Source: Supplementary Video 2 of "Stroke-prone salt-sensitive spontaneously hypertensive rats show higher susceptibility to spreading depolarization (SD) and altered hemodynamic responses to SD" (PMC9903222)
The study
The authors compare stroke-prone spontaneously hypertensive rats (SHRsp) with Wistar-Kyoto rats, on regular or high-salt, mildly protein-reduced "Japanese" diet. They study spreading depolarization (SD), a wave of near-breakdown of ion gradients in grey matter, and the blood flow response to it.

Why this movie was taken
Series 3 tested SHRsp on Japanese diet with only normal artificial cerebrospinal fluid on the cortex, without the drug and high-potassium solution used in another series. A male, 12-14-week-old, thiopental-anaesthetised SHRsp is filmed through a closed cranial window over parietal cortex by laser speckle contrast imaging (0.5 Hz, 20 µm resolution). Bottom: pseudocolour perfusion map (no colour scale shown), with a labelled Ag/AgCl electrode and two circled regions, 1 rostral and 2 caudal (0.2 mm² each). Top: blood flow (rCBF, %) against time, axis from 00:00:00 with a 00:30:00 tick; blue is region 1, red is region 2, black is the whole-window average in perfusion units. "Stimulation" marks the electrical stimulus used to trigger SD, given rostral to the window; it can cause a recording artifact.

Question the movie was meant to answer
How, if at all, does cortical perfusion change after the stimulus, where and in what order?

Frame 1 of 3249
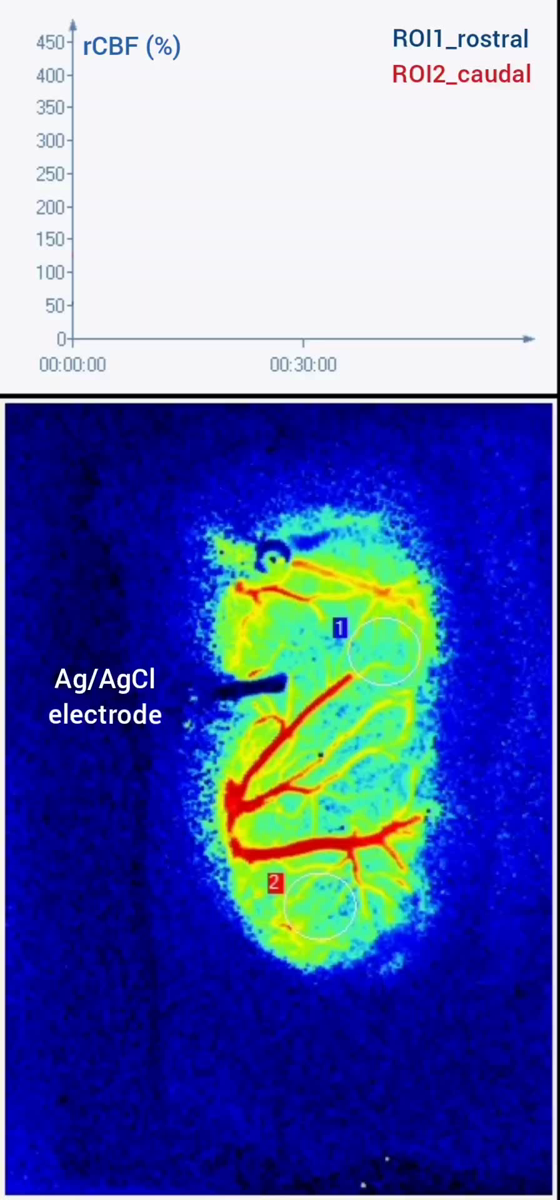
The cortex under this window is a living neurovascular unit: neurons and astrocytes packed around capillaries, fed by pial arteries and penetrating arterioles whose smooth muscle sets the local flow, and drained by pial veins. Na⁺/K⁺-ATPases hold the ion gradients that keep neurons excitable, and that pumping depends on steady delivery of oxygen and glucose. The experiment will challenge this balance with a stimulus rostral to the window. If it triggers SD, neurons and glia should depolarize en masse, spilling potassium and glutamate. In healthy cortex the arterioles usually answer with a transient hyperemia; in compromised tissue they can constrict instead, starving the pumps. Chronic hypertension and the salty diet may bias this SHRsp's vessels toward constriction, and with only normal fluid on the cortex, such a response could not be blamed on added drug or potassium.

For now the cortex appears to be perfused at rest. Fast flow fills the branching pial trunks that converge at one margin, whether arteries or veins I cannot tell, and the parenchyma between them carries lower, fairly even flow, including both regions. No patch looks ischemic; the dark bar is the electrode blocking the signal. The flow traces are still empty, so this is the starting reference, with no response yet.

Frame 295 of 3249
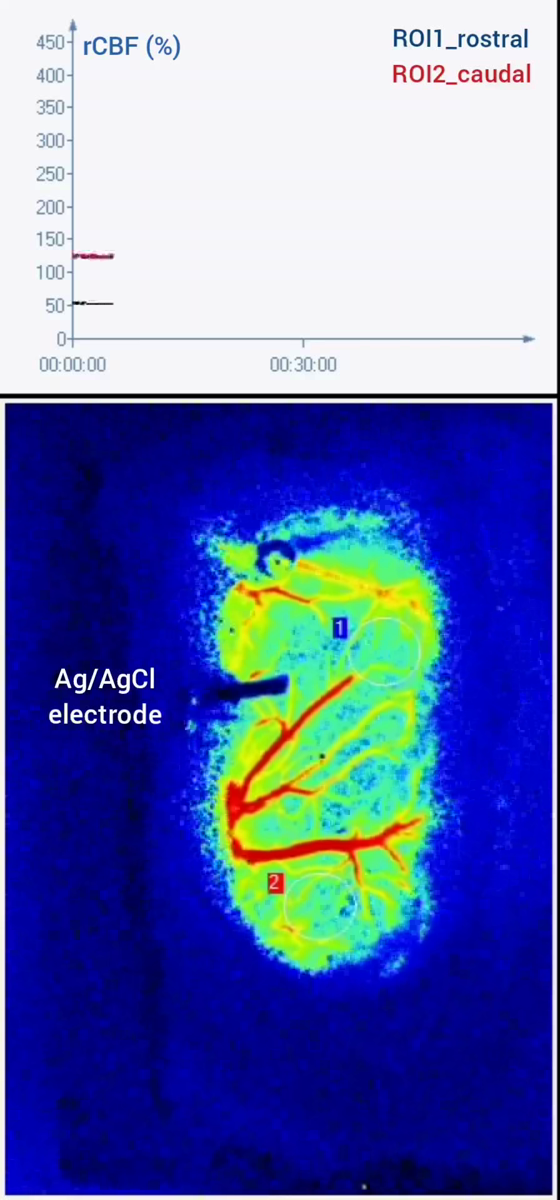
The cortex holds a steady resting perfusion for the first five minutes or so of the trace, and no "Stimulation" mark has appeared yet. The rostral and caudal regions run flat and superimposed near 125%, the whole-window average stays near 50 perfusion units, and the pial trunks and the parenchyma between them keep the same flow pattern. I do not know which reference sets the 125%, so the overlap shows matching relative values, not necessarily equal absolute flow.

This steadiness suggests that arteriolar tone and perfusion pressure are balanced, probably with supply sufficient for the Na⁺/K⁺-ATPases, though perfusion alone cannot show pump activity. It also argues against a spontaneous SD: in other work SD crosses cortex at a few millimetres per minute and usually disturbs flow strongly, so it should have shown as a moving change. Hypertension and diet have produced no visible flow instability at rest, so any vascular fault may emerge only under challenge.

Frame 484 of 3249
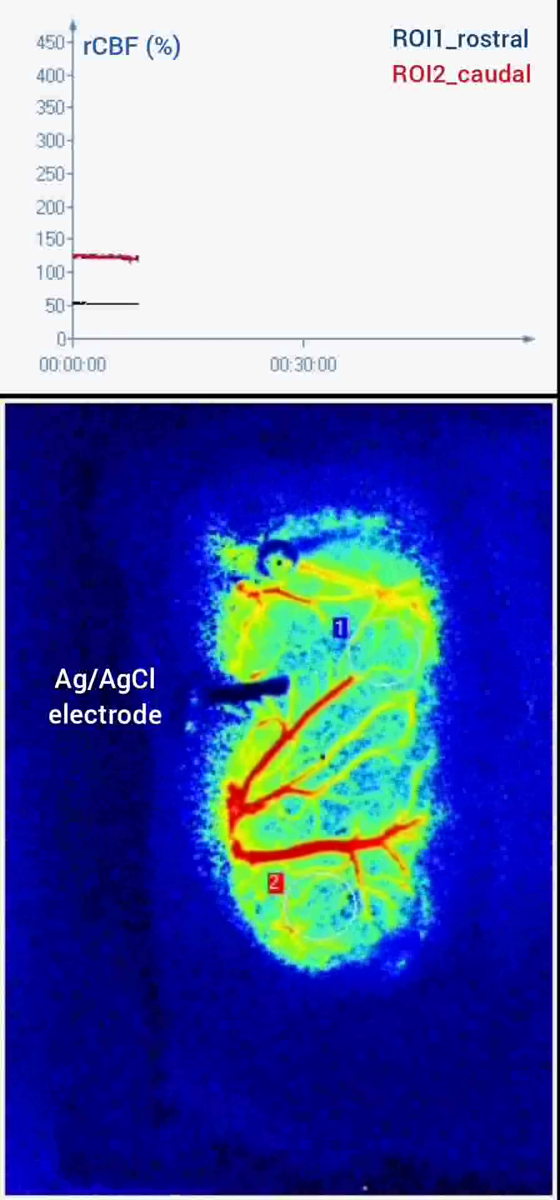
The cortex is still at rest, now about eight and a half minutes into the trace, with no "Stimulation" mark yet. Both regions stay nearly superimposed, easing only from about 125% to roughly 120% at the end, while the whole-window average remains near 50 perfusion units and the pial trunks and parenchyma keep their flow pattern.

A dip this small is close to the trace's own noise, so I would not call it a vascular response. If it is real, its near-simultaneous appearance in the rostral and caudal regions fits a shared influence, such as a slight drift in blood pressure, arterial CO₂ or anaesthetic depth, better than an SD, which should reach one region before the other. The flat whole-window average gives no support for a general fall, though averaging in low-signal surroundings could hide one. The resting balance of arteriolar tone and perfusion pressure therefore appears to hold.

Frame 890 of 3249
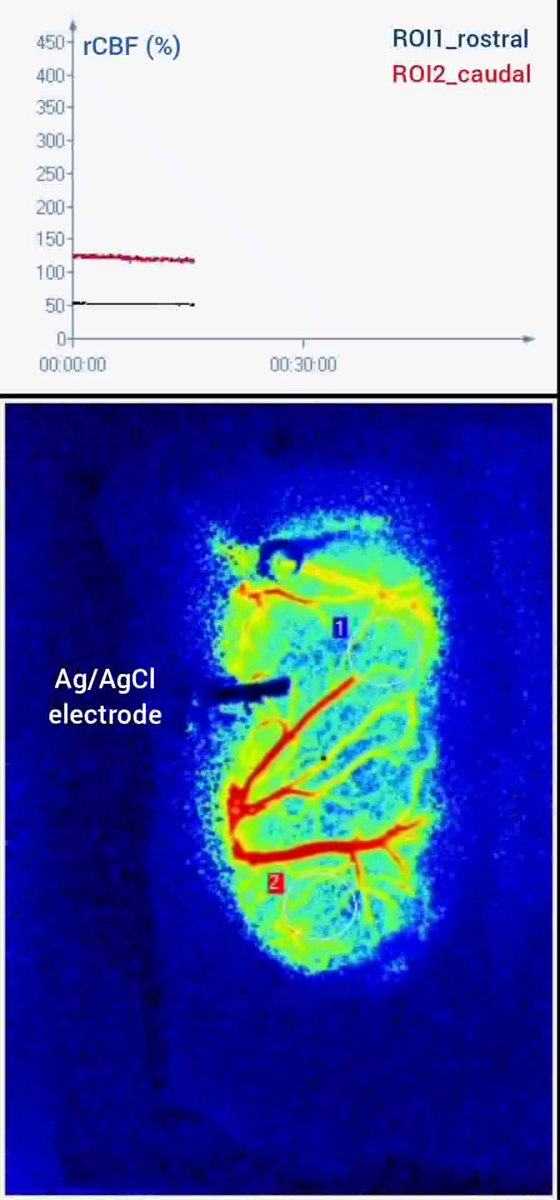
The cortex is still at rest about 16 minutes into the trace, with no "Stimulation" mark, but its perfusion is settling very slowly. The rostral and caudal regions have eased together from about 125% to just under 120%, while the pial trunks and the parenchyma between them keep their flow pattern. The earlier dip, which I treated as close to noise, now looks like part of this lasting, gradual decline.

A fall of roughly 5% of the starting flow, spread over many minutes and shared by both regions, fits a slow systemic influence or a small general rise in arteriolar tone. Blood pressure, CO₂ or anaesthetic depth could each do this, and the movie cannot separate them; instrument drift is also possible. No moving front or lag between regions suggests SD. The drift is small enough that the baseline should still serve for judging a response to the stimulus.

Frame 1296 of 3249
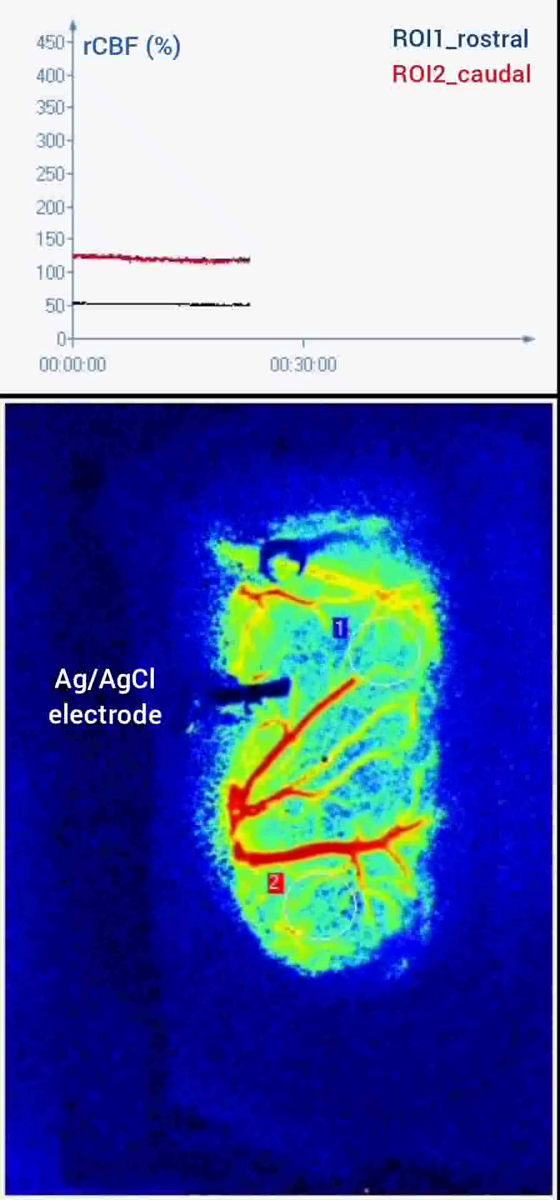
The cortex remains at rest about 23 minutes into the trace, still with no "Stimulation" mark, and its slow decline has levelled off. Both regions now hold at roughly 117–120%, with perhaps a slight upturn at the end, while the whole-window average stays near 50 units and the pial trunks and parenchyma keep their flow pattern. The rostral trace may sit a hair above the caudal one in the last minutes, but the gap is within the noise and I would not read a regional difference into it.

The plateau weakens the idea of progressive failure, such as a continuing fall in blood pressure or steadily tightening arterioles. Arteriolar tone and perfusion pressure have more probably settled into a new balance only slightly below the first, though the movie measures neither. That gives a stable reference in both regions against which a stimulus-evoked change should stand out.

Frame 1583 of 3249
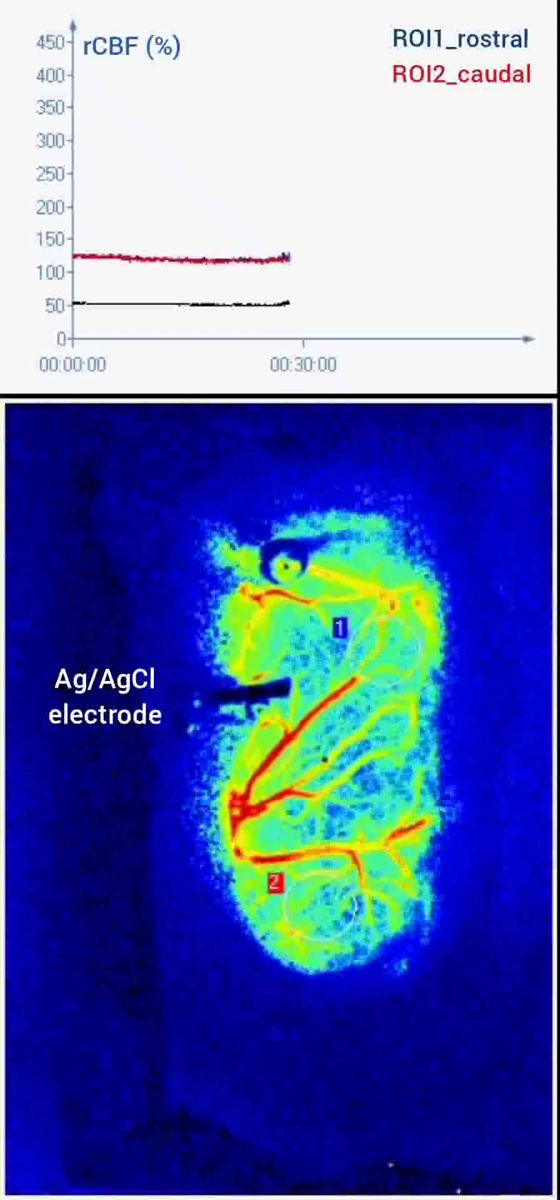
The cortex stays near its resting state for almost all of this interval, but in the last minute or so, at about 27-28 minutes, flow becomes unsettled in places. The rostral trace turns jittery and reaches about 125-130%, the whole-window average lifts a little above 50 units, and the caudal trace stays near 120%. No "Stimulation" mark has appeared.

The clearest change belongs to one vessel. The large caudal pial trunk first dims briefly around its far fork, recovers, and then within about ten seconds loses most of its width and peak signal along its length. Its far tip, the neighbouring diagonal trunk and the parenchyma keep their flow, and finer vessels around the rostral region stand out more clearly. A blood pressure change should reach the other trunks too, and the tissue has not shifted, so whole-field movement or refocusing explains this poorly. Flow in that trunk has probably fallen or been rerouted, through constriction, local compression or, if it is a vein, a change in which tributaries feed it. With no travelling front through the parenchyma, I see no evidence of SD yet.

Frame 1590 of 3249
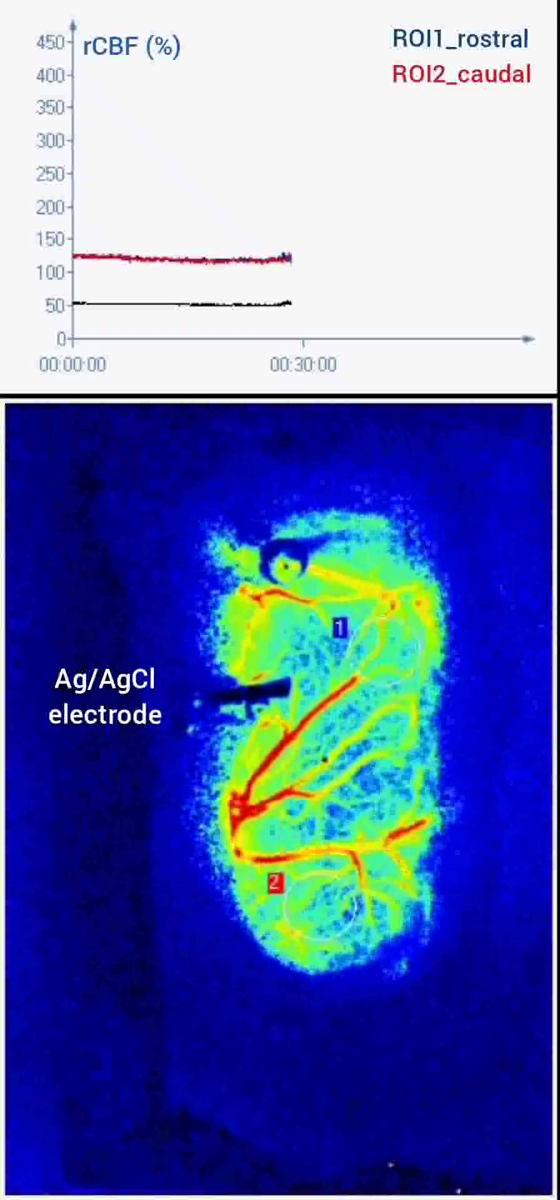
The cortex shows no clear perfusion change over these few seconds. The rostral and caudal regions stay at roughly 120-125%, the whole-window average remains just above 50 units, and no "Stimulation" mark has appeared. The caudal trunk stays thin and may still be losing a little core flow, while its far tip and the diagonal trunk hold theirs.

The trunk's loss of flow was therefore not a single-frame glitch. Its confinement to one vessel, with the tissue still in place, favours a real local change such as constriction, compression or rerouted drainage over a lasting refocus or displacement, although the movie cannot name the mechanism. The parenchyma beside the trunk keeps its flow, so supply or drainage there is probably being shared with other vessels.

The absence of a travelling front is only weak evidence here: at the few millimetres per minute known for SD, a wave would cover less than about half a millimetre in this time, and one starting rostral to the window might not yet have entered it.

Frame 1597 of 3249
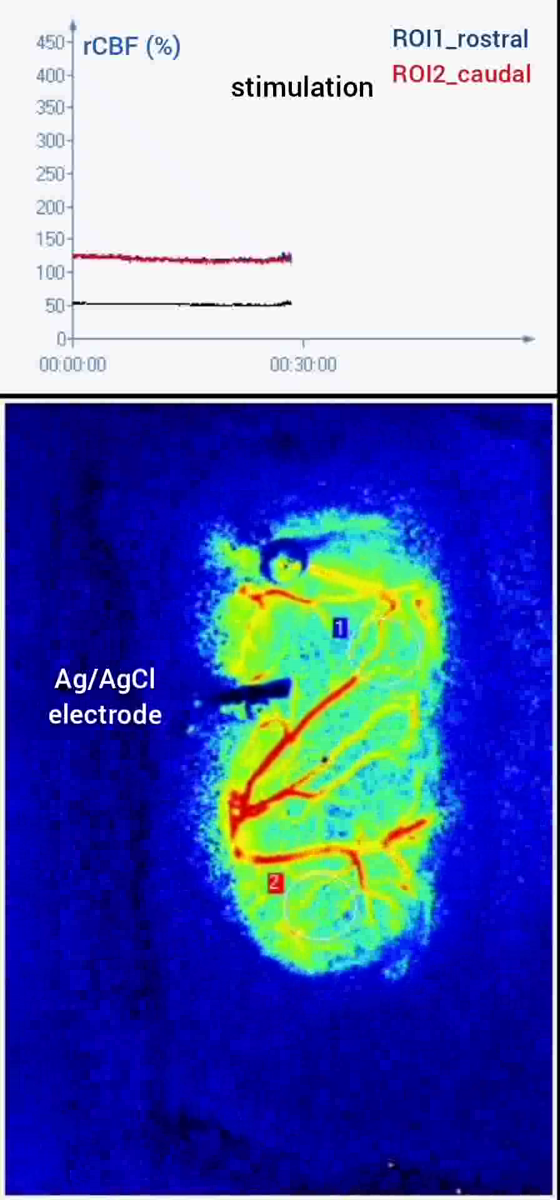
The cortex rostral to the window is now marked as stimulated, at about 28 minutes into the trace, but the tissue under view shows no blood flow response yet. From other work, strong current depolarizes neurons around the stimulation site, which release potassium and glutamate. If enough grey matter is driven past threshold, local clearance and Na⁺/K⁺-ATPases are overwhelmed and SD ignites; otherwise the gradients recover. The movie cannot yet show which is happening.

Both regions remain at roughly 120–125%, the whole-window average stays just above 50 units, and the pial trunks keep their course and, apart from the thinned caudal trunk, high flow. The parenchyma looks slightly brighter and more uniform, but the signal outside the exposed cortex rises proportionately more, which favours a recording artifact over arteriolar dilation.

The unsettled signal preceded this mark by a minute or so, so preparation for the stimulus may have contributed to the jitter, but the loss of flow confined to the caudal trunk still looks local to that vessel. Any SD would probably still be near its origin, so a first effect should appear at the rostral edge.

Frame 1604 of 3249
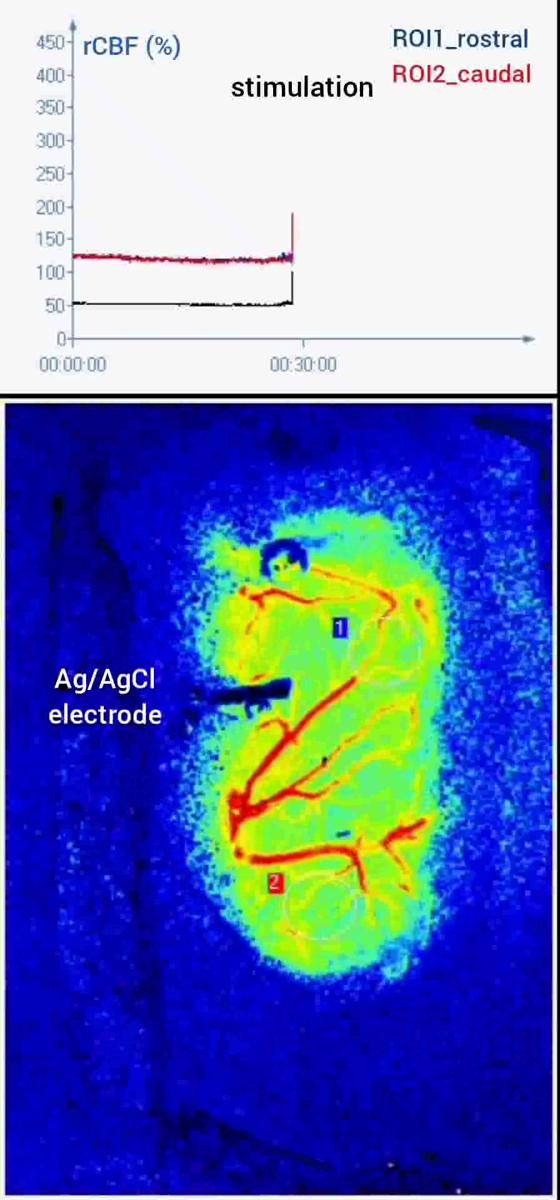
The cortex shows an abrupt jump in apparent perfusion around the stimulus, but this is most likely a stimulation artifact rather than the start of an SD blood flow response. Within seconds the caudal trace shoots from about 120% to 190%, and the whole-window average doubles from about 50 to 100 units; the rostral trace cannot be seen separately in the spike.

The map rises across the parenchyma and pial vessels almost at once, without a front, and the signal also increases beyond the exposed cortex, where cortical arterioles cannot be responsible. Probably the current twitches muscle or jolts the head, and that motion blurs the speckle so that it reads as faster flow. Local hyperemia from directly excited neurons could be hidden underneath, but it should be strongest near the stimulus.

SD known to creep at millimetres per minute could not cross the window this fast. Whether one has ignited out of view remains open.

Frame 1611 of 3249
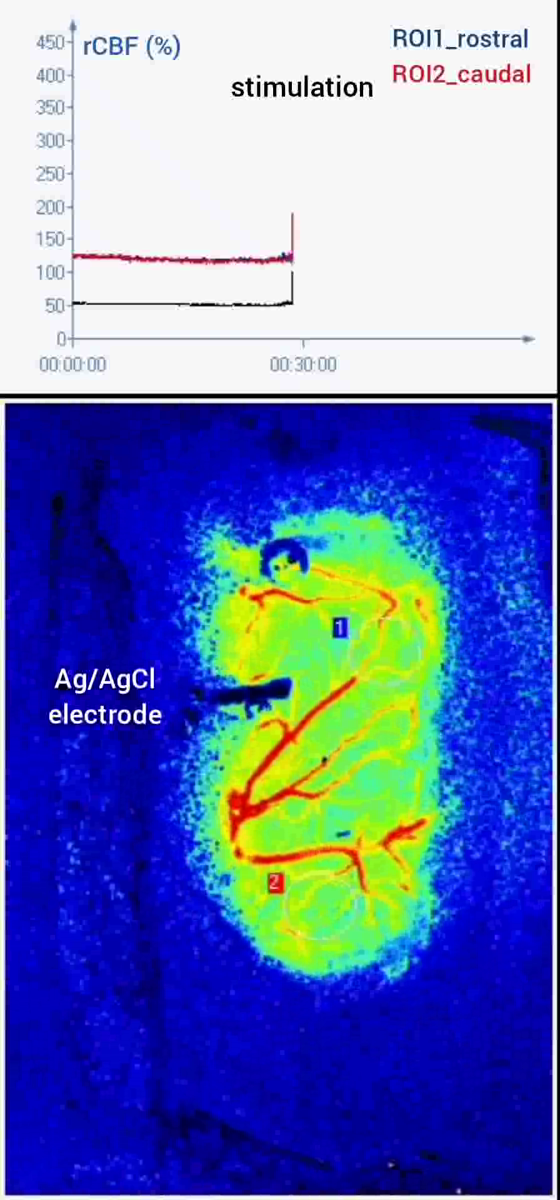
The cortex shows no new blood flow response over these few seconds, and its apparent perfusion stays raised rather than building or spreading. The parenchyma around both regions still reads about a fifth above its level just before the stimulus, and the signal beyond the exposed cortex is still raised by proportionately more. Cortical arterioles could not raise that outside signal, so the artifact is probably continuing and this frame is a poor post-stimulus reference. The pial trunks keep their course, and no band of raised or lowered flow enters from the rostral edge.

The traces add nothing beyond the spike. The slight fading of the rostral pial vessels is within the flicker and does not show constriction.

This does not rule out SD. At the millimetres per minute known from other work, a wave would cover well under a millimetre in this interval, so one ignited rostral to the window could still be out of view. A vascular response to it should appear near region 1 before region 2.

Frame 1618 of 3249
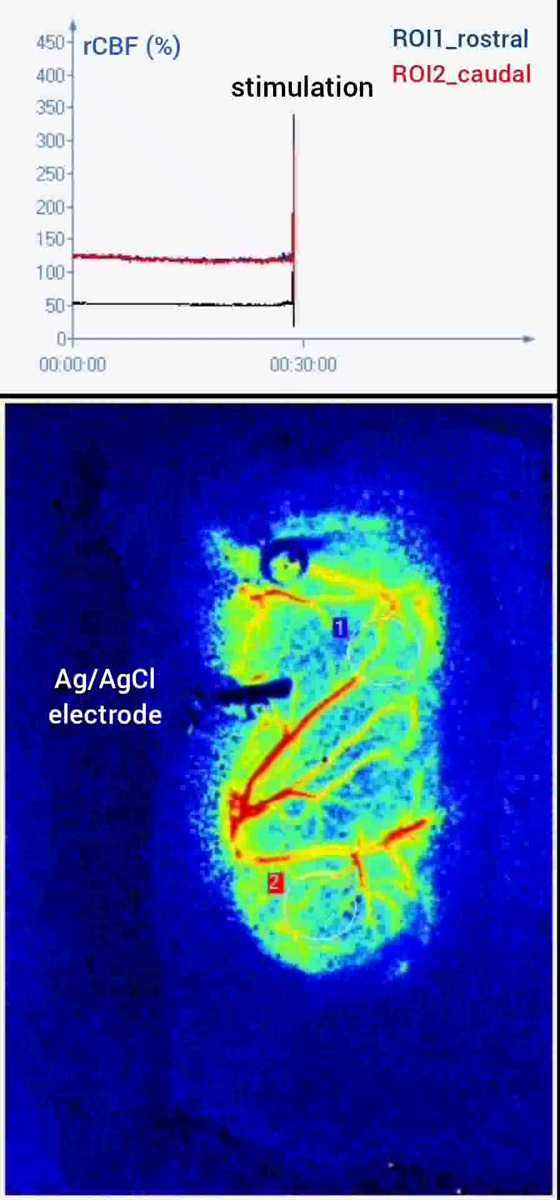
The cortex leaves the stimulation artifact here without any SD blood flow response. The rostral trace spikes to about 340% and the caudal one less far, while the whole-window average swings down to about 20 units. Arteriolar smooth muscle could not drive such opposite extremes within seconds; movement or altered illumination during the stimulus could.

Apparent perfusion then drops through both regions at once, without a front, and the signal outside the exposed cortex drops with it. Both regions land on the level they held just before the stimulus, so this is the raised signal switching off rather than vasoconstriction. The caudal trunk returns to the thin, weak state it had before the stimulus, while its far tip and the diagonal trunk keep strong flow. That vessel's trouble therefore outlasts the artifact and was not caused by it.

SD remains unproven until a slower change spreads from region 1 toward region 2.

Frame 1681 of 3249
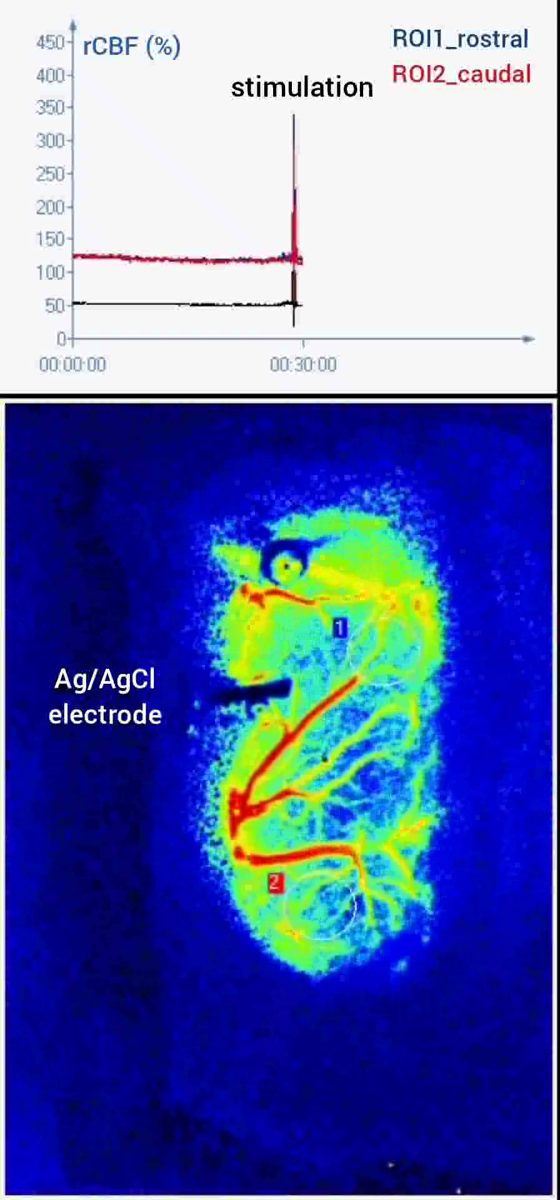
The cortex now shows its first plausible blood flow response to SD: apparent perfusion rises at the rostral edge just over a minute after the stimulus. A further spike early in this interval, to about 230% in the rostral trace, starts and ends within seconds and is again probably artifact. Region 1 then holds near 120-124%, while region 2 slips to about 112-113% and the midcortical parenchyma loses up to about a tenth of its pre-stimulus flow.

That slip is broad and shallow and is not a severe constriction. The caudal trunk regains flow along its base but loses it at its far branches, so a local supply or drainage change could contribute. Mild constriction ahead of an SD is another possibility; in rats a brief fall of about 10% in blood volume can precede the hyperemia (PMC9714680).

By the end, the rostral parenchyma brightens and the pial vessel near region 1 starts to gain, while tissue around region 2 shows no rise. The delay and location fit an SD creeping in from the stimulated site, with arterioles dilating as neurons and glia depolarize. Caudal spread from region 1 to region 2 would be the decisive evidence.

